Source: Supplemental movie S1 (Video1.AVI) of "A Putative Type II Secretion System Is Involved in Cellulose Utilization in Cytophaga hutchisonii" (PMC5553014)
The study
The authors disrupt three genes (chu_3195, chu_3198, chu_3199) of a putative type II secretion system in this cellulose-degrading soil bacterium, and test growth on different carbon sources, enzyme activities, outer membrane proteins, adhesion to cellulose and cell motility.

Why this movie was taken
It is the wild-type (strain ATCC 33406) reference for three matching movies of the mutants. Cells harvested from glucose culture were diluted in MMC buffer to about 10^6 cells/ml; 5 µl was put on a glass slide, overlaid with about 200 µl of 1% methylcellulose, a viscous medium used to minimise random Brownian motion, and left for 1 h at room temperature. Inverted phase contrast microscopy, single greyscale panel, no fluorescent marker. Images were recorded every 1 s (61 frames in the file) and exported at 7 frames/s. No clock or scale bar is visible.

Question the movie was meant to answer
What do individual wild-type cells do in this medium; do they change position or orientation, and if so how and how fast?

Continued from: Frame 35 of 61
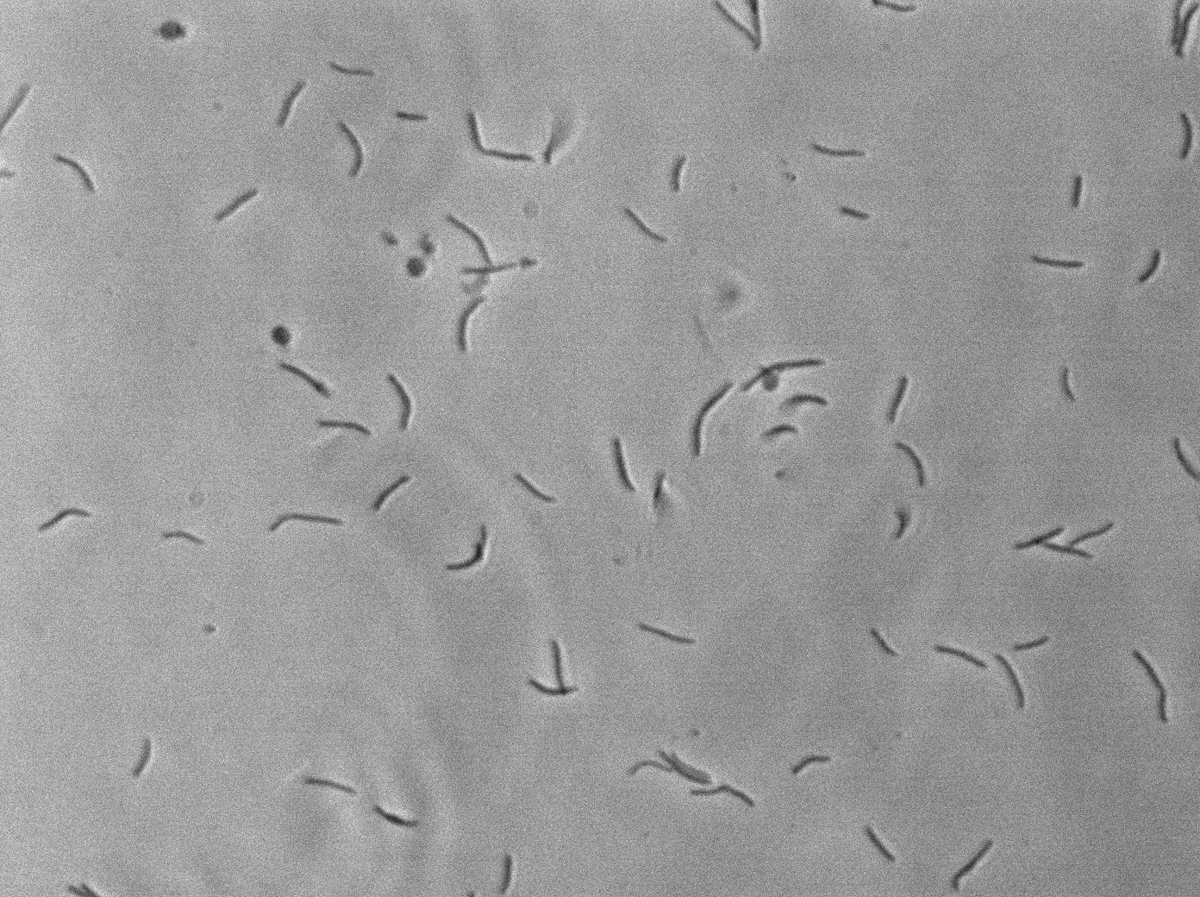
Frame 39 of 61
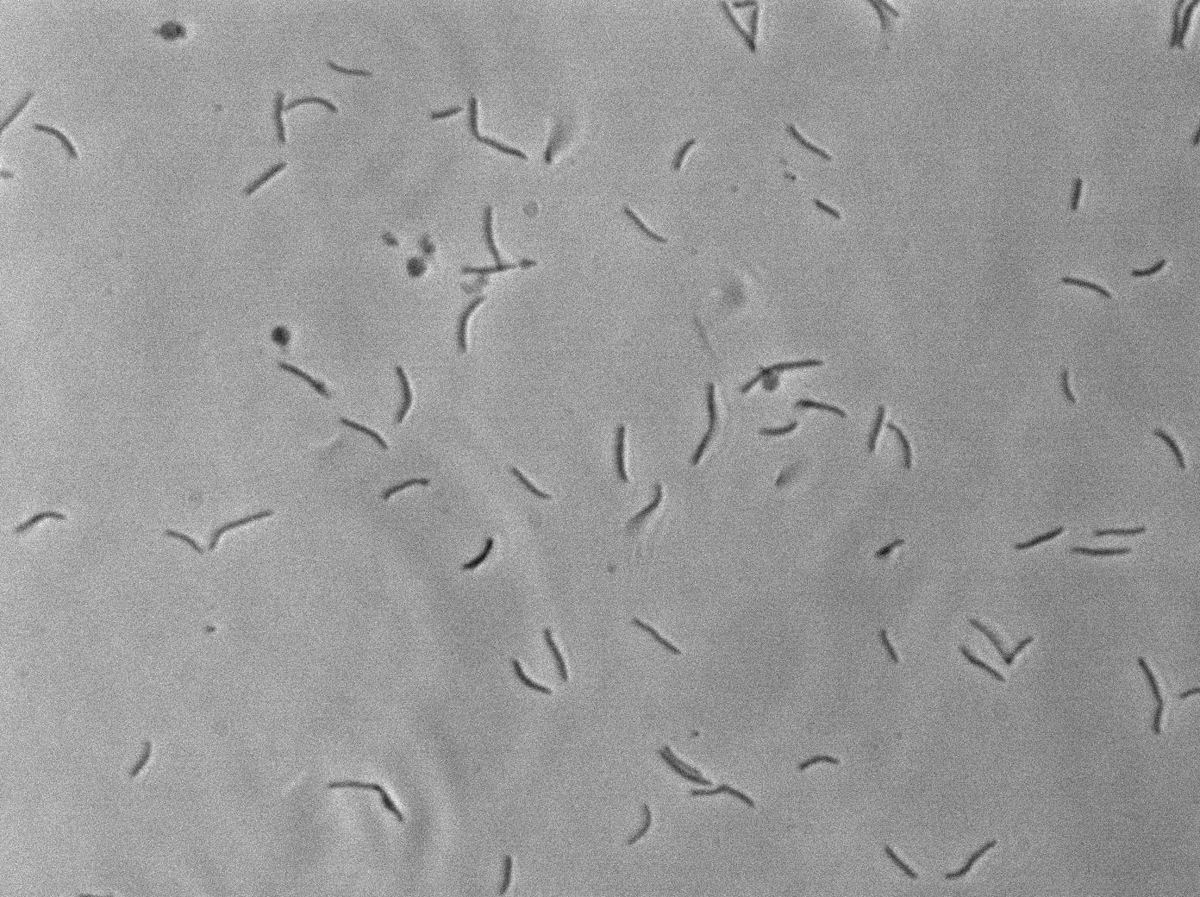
Wild-type cells keep joining and leaving one another, and one cell now gives clearer evidence for rolling. A long bent rod stays nearly in place while its bend flips to the opposite side within about a second, keeping a similar shape. Rotation about the long axis explains this more simply than flexing, and would fit adhesins moving along a helical path, though neither is visible and a loosely held cell could also roll passively.

Contact itself is reversible: the L-shaped pair closes within about a second into one short, dark body, probably stacked again, whereas the crossed pair nearby slides apart. A curved cell leaves the clustered rods and turns as it moves away.

Longer travel can also be fairly steady. One hooked cell advances most of a body length in 4 s, hooked end first, until it meets a short neighbour. A tipped cell lies down within a second, then its far end blurs, probably lifting again. The cell that had met the debris-bound rod slides along it and swings upright across it within about 2 s, while the debris-bound rod hardly moves.

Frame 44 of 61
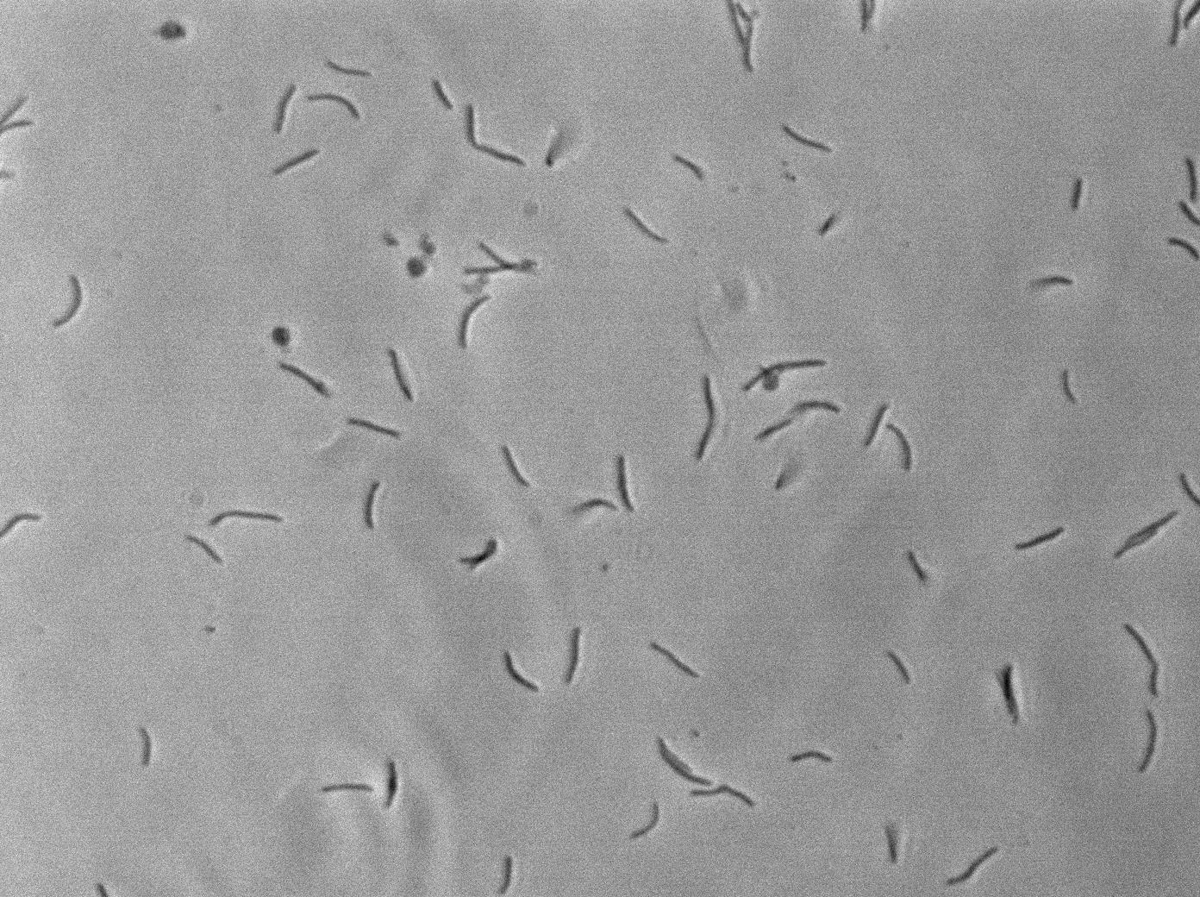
Wild-type cells now assemble as readily as they separate, and side contact packs several into one body. Two nearly parallel rods cross within a second, open into a V while turning, then close up lengthwise over the next 2 s. The V-shaped pair and the rod beside it likewise collapse into one dark, compact bundle, so that bundle probably holds three stacked cells. The cells' adhesins may be pulling on neighbours, or passive sticking may hold them; dissolved polymers can press bacteria together without any cell activity (PMC9243289), and methylcellulose may do so here.

Elsewhere a cell from the edge slides along a bent neighbour and ends pole to pole with it. A hooked cell swings nearly horizontal within about 2 s, its hooked end meeting a rod's lower pole; its far end later blurs, again suggesting grip near one end.

The visitor lying across the debris-bound rod stays upright for about 4 s, then swings over by roughly 45° in one second. It arrived by its own movement, so its swing says nothing about debris-bound cells: the rod at the particle itself still does not move.

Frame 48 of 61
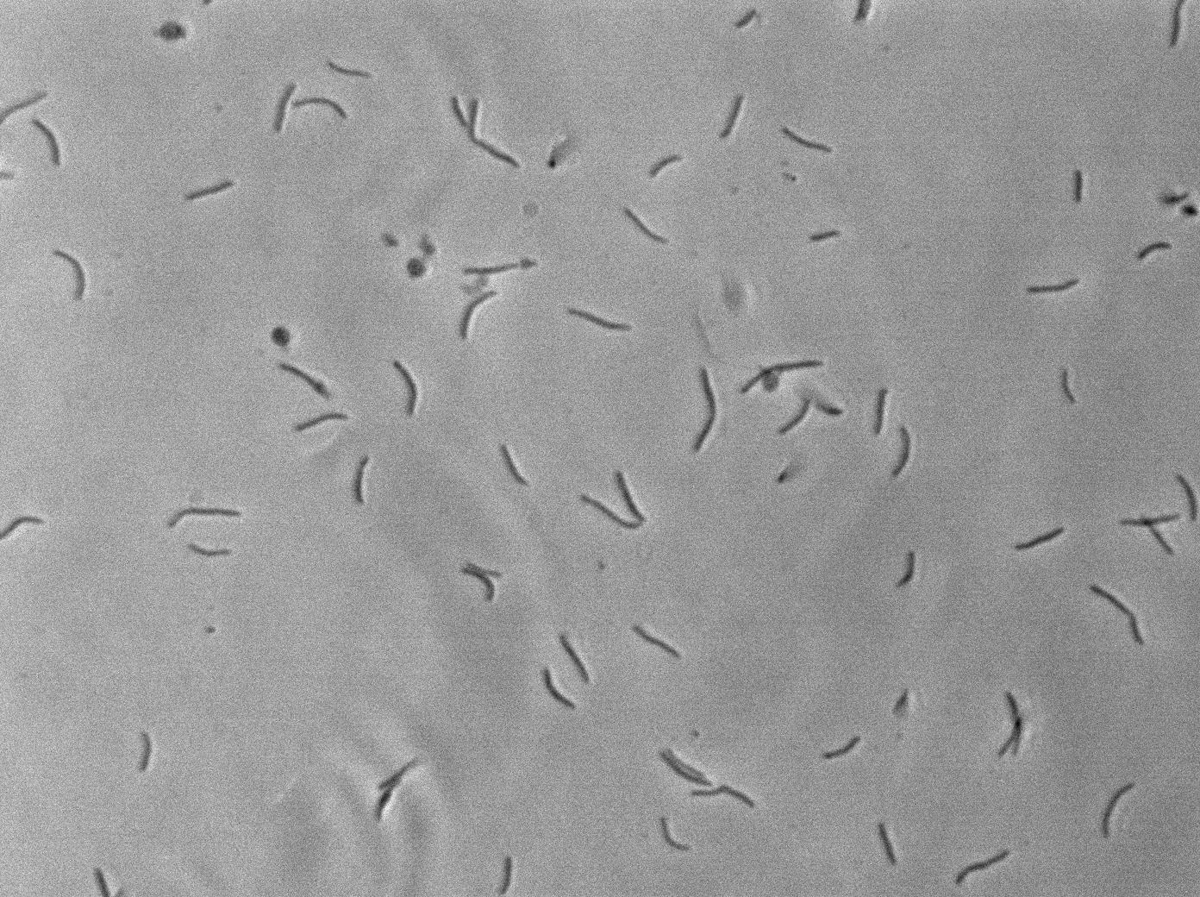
Wild-type cells now undo their stacking, and the visitor at the debris-bound rod leaves it. That cell, which had just swung over, swings past the particle within a second, comes free during the next, then moves off and turns as a separate rod, leaving the debris-bound rod almost in place. It was held only briefly, so touching a fixed cell does not trap a mobile one; whether its own adhesins pulled it away cannot be seen.

Three compact dark bodies reopen into crossed or forked cells, mostly in the last two seconds. This confirms that they were stacks, and shows that close side contact does not bind cells permanently; the forked bundle clearly holds at least two cells, possibly three.

Contact is also followed by turning. A curved cell meets an upright rod's lower pole; within the next second the rod swings about 45°, and the two lie nearly parallel. Nearby, a tipped cell lies down across a rod, backs off within a second and forms a V, another sign that travel along the axis reverses.

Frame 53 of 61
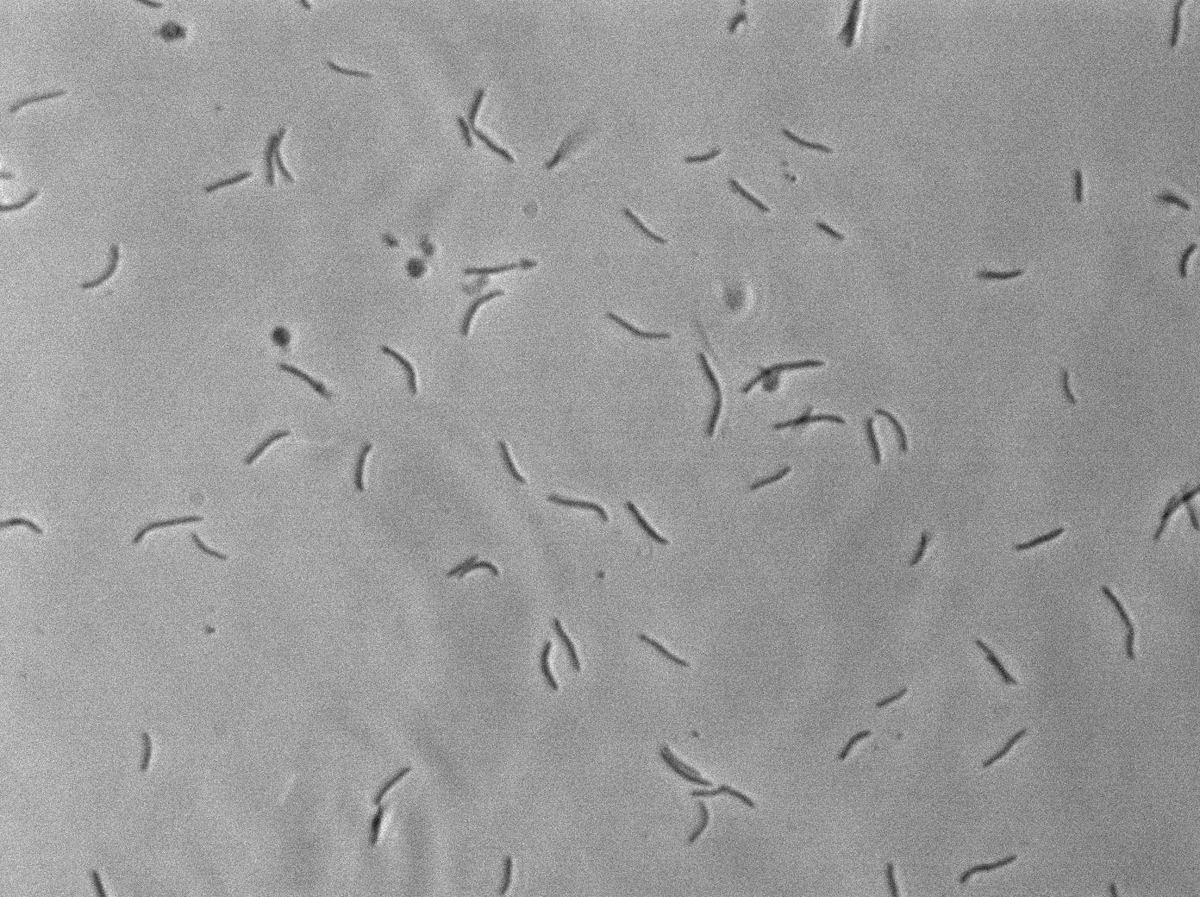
Wild-type cells now show how a stack comes apart: partners slide lengthwise along each other. One crossed pair first closes into a single bowed body, extends within the next second into what looks like one long filament, then parts at the shared poles and turns into two separate rods. Each cell's adhesins may pull on its partner or the glass, though loosely held rods could also slip along each other. A second crossed pair slides nearly pole to pole within about 2 s.

Assembly continues elsewhere. A curved cell moves up beside an upright rod within about 2 s to form an arch, which then barely changes. Another joins a crossed group, which swings steeply in the last second.

Turning again proves reversible: one rod turns by about 45° over 2 s, holds for another 2 s, partly blurred as one end probably lifts, then swings back close to horizontal within a second, displaced by nearly a body length. A tipped cell partly lies down, rears again, then settles flat, so surface grip is still being gained and lost. Several debris-bound rods stay put.

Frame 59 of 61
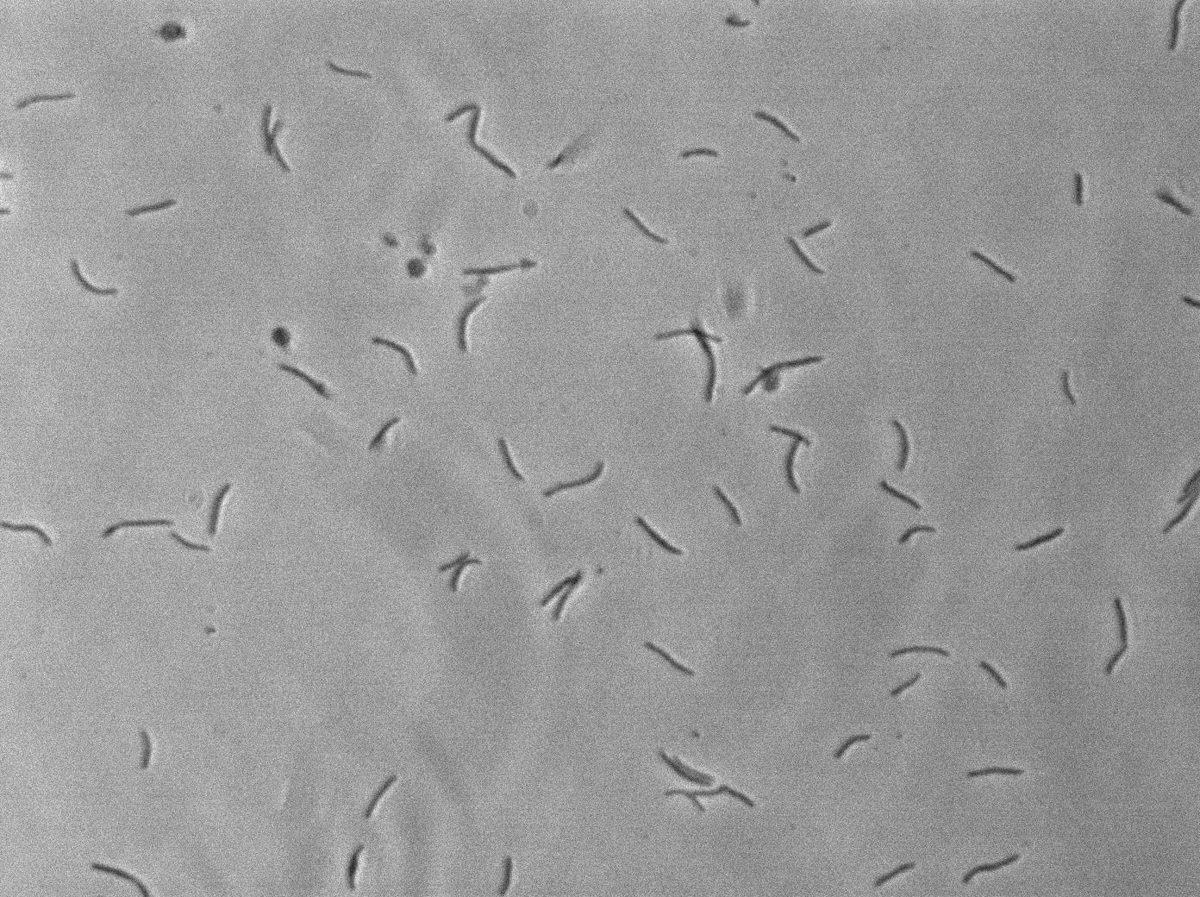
Wild-type cells keep mixing travel with turning, and one short rod turns unusually evenly: it rotates a little over 80° in one direction over 6 s while shifting about a body length. An off-centre pull about a grip point could do this, but one even turn among many cells is also expected by chance, because turns in the field as a whole do not keep their direction from second to second. Travel remains uneven, since another rod covers a full body length in 2 s and then stops with its pole close to a short cell.

Contacts keep turning over. The arch proves only a pause: within about 3 s its straight member slides past the curved partner's pole and turns away. A dark rod that looked single opens into a long bowed cell and a short rod, so it was a stack. Meanwhile, a curved cell reaches a bowed rod's upper pole within a second, crosses it and stays.

A hooked cell's bend flips sides within a second, strengthening the case for rolling. Debris-bound cells still hardly move, so the wild-type baseline is individual movement along the cell axis, without a shared direction.

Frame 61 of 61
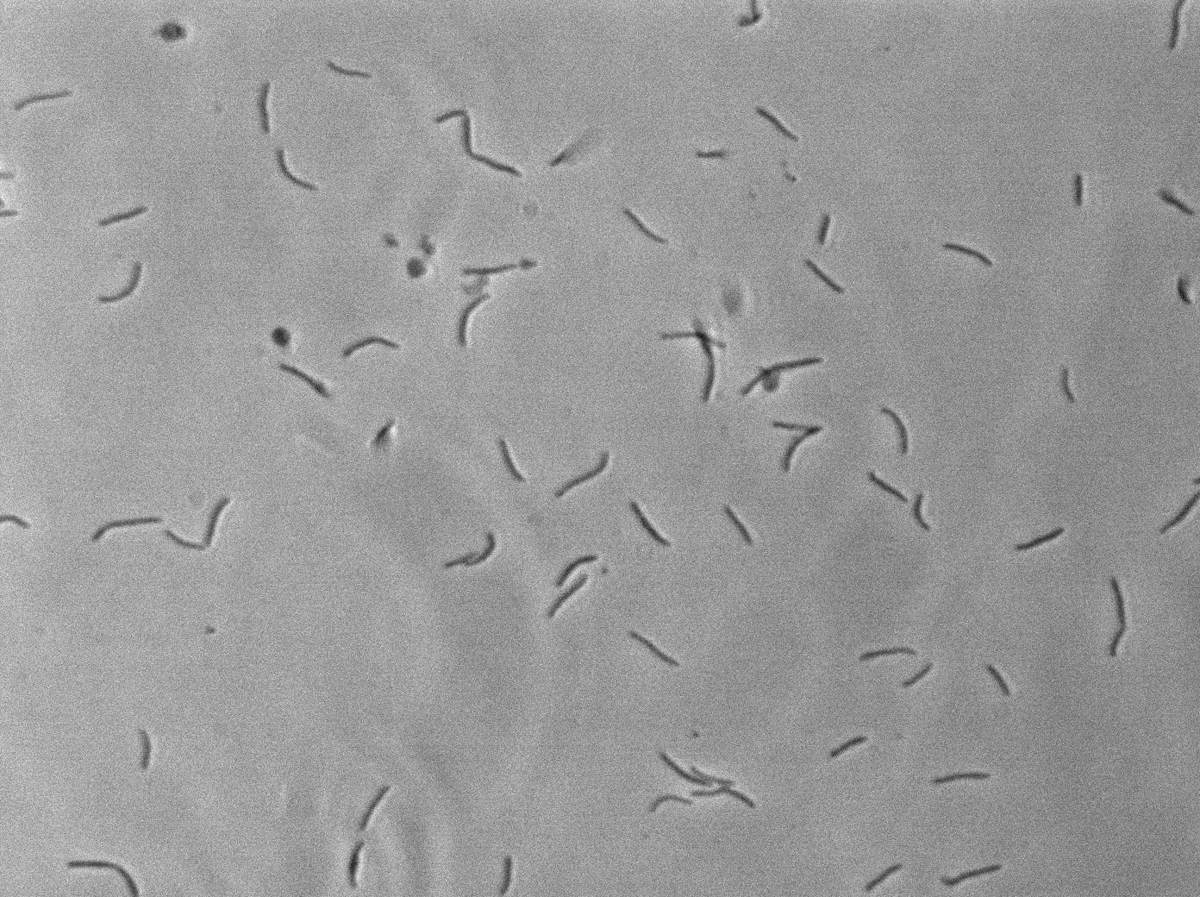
Wild-type cells are still moving along their axes and turning as the recording ends, and paired cells again separate by sliding lengthwise. A crossed pair slips past itself in opposite directions and becomes two clear rods within 2 s. A V-shaped pair likewise shears apart, each partner moving its own way, which would fit each cell pulling on the glass or on its partner. Another crossed pair instead slides until the bowed cell's pole meets its partner's pole.

A hooked cell looks straight for one second, then shows its hook on the original side again. It may have rolled partway and back, turning the hook toward or away from the viewer, although brief flexing fits too. A curved cell turns about 80° in 2 s, and a short rod swings steeply within one.

Debris-bound cells stay nearly fixed. The baseline is therefore individual back-and-forth travel, turning and tipping. For the cells that move, a typical step is about a tenth of a body length per second, and steps above 0.6 are rare. Without a scale bar absolute speed stays unknown, and nothing here shows the role of secretion.

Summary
Wild-type *Cytophaga hutchinsonii* cells, which lack flagella, move independently near the glass, mainly along their own length. In other work this species glides on glass and needs its type IX secretion system to do so (PMC7906972); in the related *F. johnsoniae*, proton-powered motors carry adhesins along the body (PMC8986121). No such machinery is visible here. Within the first 5 s, some cells travel one to one and a half body lengths while others turn, and reversals are already about as common as repeats. A rod stands on end at 6–8 s and again at 17–18 s. At 10–15 s touching neighbours slide in opposite directions while other cells stay fixed, which argues strongly against flow. At 20–24 s a cell slides over neighbours and leaves a cluster. From 29 to 47 s, chains and clusters break up, cells stack and reopen, and a free cell reaches a debris-bound rod, lies across it and leaves. Travel, turning and pair separation continue to 60 s, with no shared direction or lasting aggregation.

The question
Partly answered. Many cells change both position and orientation, by travel along the long axis, turning and tipping. Moving cells shift about 0.2 body length per second along the axis (root mean square) and only about a quarter as much or less sideways; steps above 0.6 body length are rare. This bias is larger than free jitter in plain fluid would give and fits gliding. However, neither travel nor turning keeps its direction from one second to the next, so gliding with reversals within about a second cannot be told from random motion guided along the cell. In the matching movies of the mutants, cells also move; the chu_3195 and chu_3198 fields show clear directional persistence that this wild-type field lacks, and the chu_3198 and chu_3199 fields contain more fixed cells. With one field per strain, this is a comparison of recordings, not proof of a secretion effect. No scale bar gives absolute speed, and no de-energised control is included.

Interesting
1. Bent cells flip their bend within about a second while keeping a similar shape (frames 16–21, 35–39, 53–59). They may roll about the long axis, as helical adhesin tracks would predict. Confidence is moderate for rolling and low for its cause, because passive rolling or flexing remains possible. Faster imaging of cells carrying an off-axis surface label, with and without the proton gradient, would separate these.

2. Cells slide along one another, stack into compact bodies and separate within seconds (frames 20–25, 39–53). Neighbours' surfaces may serve as a gliding substrate, which could matter when cells crowd a cellulose fibre. Reversible stacking is clear; active pulling is a guess, and methylcellulose may push cells together passively, as polymers do in other bacteria (PMC9243289). Mixing labelled motile cells with de-energised ones, with and without methylcellulose, would test it.

3. Some cells, including some without visible debris, keep nearly the same place and orientation across frames 1, 16, 35, 48 and 61. They may be dead, de-energised or tightly adhered. The difference is clear; its cause is not. Viability and membrane-potential dyes, longer tracking and a reversible proton-gradient inhibitor would help.

